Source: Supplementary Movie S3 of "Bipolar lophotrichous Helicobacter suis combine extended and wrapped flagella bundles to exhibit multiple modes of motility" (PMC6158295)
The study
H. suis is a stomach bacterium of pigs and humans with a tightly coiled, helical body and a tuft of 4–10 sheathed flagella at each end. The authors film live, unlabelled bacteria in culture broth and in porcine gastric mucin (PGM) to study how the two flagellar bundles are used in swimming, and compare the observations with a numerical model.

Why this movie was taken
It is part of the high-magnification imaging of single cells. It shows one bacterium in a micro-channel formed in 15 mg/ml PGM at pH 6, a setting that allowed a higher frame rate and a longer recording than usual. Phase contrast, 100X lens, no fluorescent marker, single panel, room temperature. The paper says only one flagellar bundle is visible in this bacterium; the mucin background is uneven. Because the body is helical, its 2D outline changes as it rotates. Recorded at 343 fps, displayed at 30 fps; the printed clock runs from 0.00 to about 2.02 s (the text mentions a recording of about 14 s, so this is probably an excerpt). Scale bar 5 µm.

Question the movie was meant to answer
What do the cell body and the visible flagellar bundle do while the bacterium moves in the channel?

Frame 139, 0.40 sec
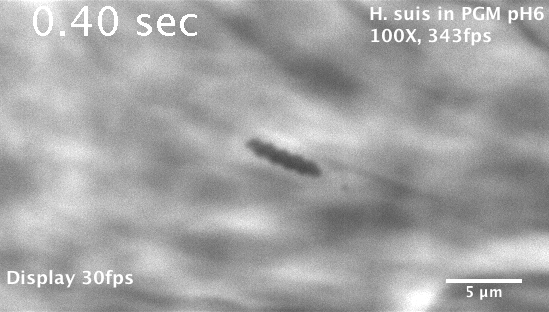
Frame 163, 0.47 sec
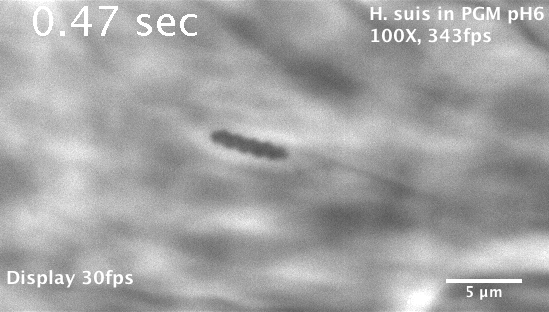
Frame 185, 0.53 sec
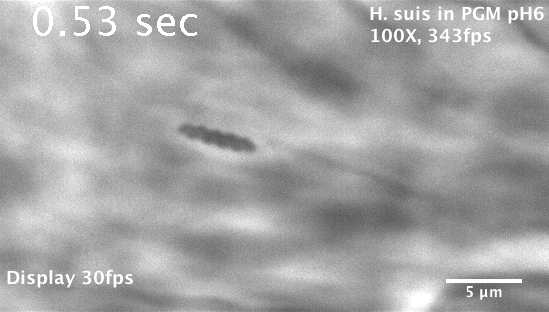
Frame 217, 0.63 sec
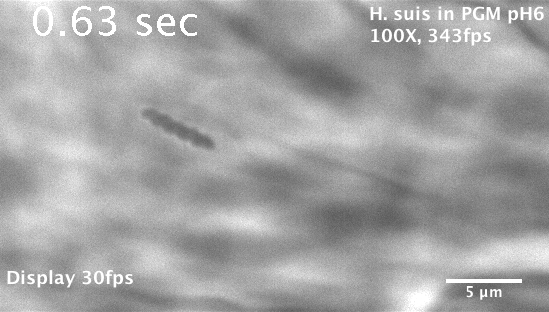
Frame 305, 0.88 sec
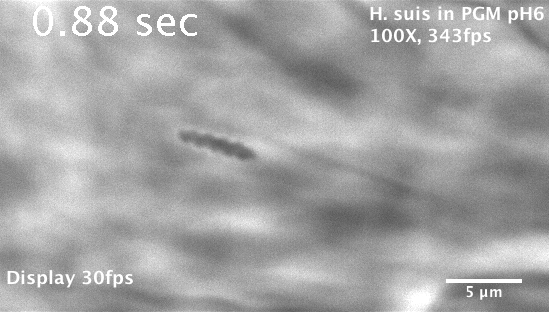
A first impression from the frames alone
Body roll rate seems to follow position in the channel: slower toward the original-direction end, faster toward the other, with speed nearly unchanged. From the roll rates in the notes: in both reverse runs roll rises as the cell moves away from the original-direction end (about 45 to 56 to 60, and 44 to 53 to 58 turns/s). In the second and third original-direction runs it falls as the cell moves the other way (about 37 to 29 to 22, and 43 to 27-30 turns/s). A time-since-reversal effect would need opposite trends in the two directions, whereas one position variable orders both. Speed stays near 30-35 µm/s, so advance per roll changes from about 0.5 to 1.3 µm. Inference: tighter or more gel-like mucin toward one end could resist rolling while giving the coil or flagella a better grip, with looser fluid at the other end. The first run, at a steady 30-31 turns/s, fits less well, and swimming mode also shifts the rate at a given place.

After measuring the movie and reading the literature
Bacterium's spin rate depends on channel position
In one filmed corkscrew-shaped stomach bacterium shuttling along a tunnel in mucus, all five passes spun faster toward the same mid-channel zone whichever way the cell was going; why is untested.

One bacterium shuttles along about 10 µm of one mucin channel, giving five passes, two of them cut by the clip. Each roll moves the scalloped outline by one pitch, so I straightened the body and followed that phase; the kymograph is clean down to zero roll at every turn.

What could not be tested comes first. There are no tracer beads, no bore measurement, no second cell in a channel and no access to the full 14 s recording. The other four movies do not retrace a path. The cause is therefore untested.

What is seen: in 5 of 5 passes roll rises from about +0.8 µm toward about -1.5 to -2 µm. Original-direction passes go from 28-29 to 38-43 turns/s between two fixed windows, reverse passes from 43 to 56-60. Position orders the 6 opposite-direction pairs better than time since run start in every case: 0.38 to 0.78 against -0.59 to 0.04.

What counts against it: no opposite-direction pair aligns best at zero lag. Four prefer 0.4-1.2 µm, with each hump late in its own direction, as some spin-up time would give; the two R1 pairs prefer +0.4 and +2 µm. In coarse bins one pair of six is negative (R1-L2, -0.41). Profiles are smooth and short, so these coefficients rest on few independent points.

The first reader's ramp is wrong in shape. Roll is a hump: it falls again toward the left stop, and the second reverse run is flat over the right half. The first run, thought an exception, follows the mid-channel rise. Speed is not constant either. It rises 1.08-1.25x where roll rises 1.3-1.4x, and its position profile is less consistent (-0.21 to 0.89). Advance per turn in reverse changes from about 0.5 to about 0.8 µm; values above 1.3 µm occur in one pass only.

My best guess is that local bore, wall distance or mucin texture changes rotational drag, about even odds. Spin-up and slow-down around reversals, which the authors describe, likely shape the ends. A depth change cannot be separated. Tighter gel at one end is not supported, since roll falls toward both.

A side result: 12 of 13 reverse-run wobbles last 40-46 ms and contain 1.5-2.7 turns, so the paper's alignment-angle method would under-count roll in this cell.

The source gives run averages only. The nearest paper I opened reports faster return along mucus tracks, not roll by place.

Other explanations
1. Spin-up after reversal plus slow-down before the stop. About 25%, and probably a real contributor at the outer 1-2 µm. FOR: the paper describes bundle and body slowing before wrapping; in four of six pairs each hump is late in its own direction. AGAINST: time-aligned opposite-direction profiles are negative or about 0; L runs peak late and R2 peaks early.
2. Depth change relative to a wall or coverslip. About 10%. FOR: contrast is also a repeatable function of position (about 66 centre, 52 right, 36 left). Not separable here.
3. Focus or tilt artefact. About 7%. AGAINST: roll is a count of cycles, visible length is about 81-88 px until the left end, and the contrast between the two windows holds where body contrast is 53-65.
4. Motor torque or bundle state that happens to repeat by place. About 6%; not excluded.
5. Aliasing or spliced frames. Under 3%.

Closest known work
Nearest opened: PMC6609767 (passages). Bacteria in mucus swim back along their own track, on average 20% faster at the same x,y position. Same: retraced track, local mucus affects motion. Differs: speed and a forward/back difference, not body roll mapped on place in both directions.
PMC7214458 (opened, passages): E. coli in narrow channels; confinement changes drag and thrust by different factors. Same physics; no roll map along one channel.
PMC12820085 (opened, keyword passages): wrapping in 1 µm passages; no position-resolved roll in the passages read.
PMC7434897 (opened, passages): Leptospira back-and-forth at a gel border; no roll versus position in the passages read.
PMC10058440 (opened, passages): Helicobacter review, averages of V, Ω and V/Ω.
PMC6158295 (source, opened): same cell, no position analysis.
PMC7332011, PMC10673263: seen in search only.
Left as new: roll rate ordered by place within one natural mucin channel, in one cell.

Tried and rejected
First tracker lost the cell on the left and locked onto background; replaced. Body-axis wobble as roll rate: rejected, 12 of 13 reverse periods carry 1.5-2.7 turns. One linear roll-position slope per run: rejected, L1 r -0.86 but R1 -0.34, R2 -0.41, L2 -0.01, R3 +0.44, because the profile is humped. Time since start and time to end: rejected for opposite-direction pairs, not for same-direction ones. Mirror-image null: direct beats mirror for L1-R2 and L2-R2, but not L2-R3 (0.85 direct, 0.87 mirror), so that pair says little alone. Roll-in-place near frames 433 and 609 (about 26 turns/s at 2-3 µm/s) has low coherence, 0.68 and 0.57, and is not relied on. Other movies as controls: not usable.

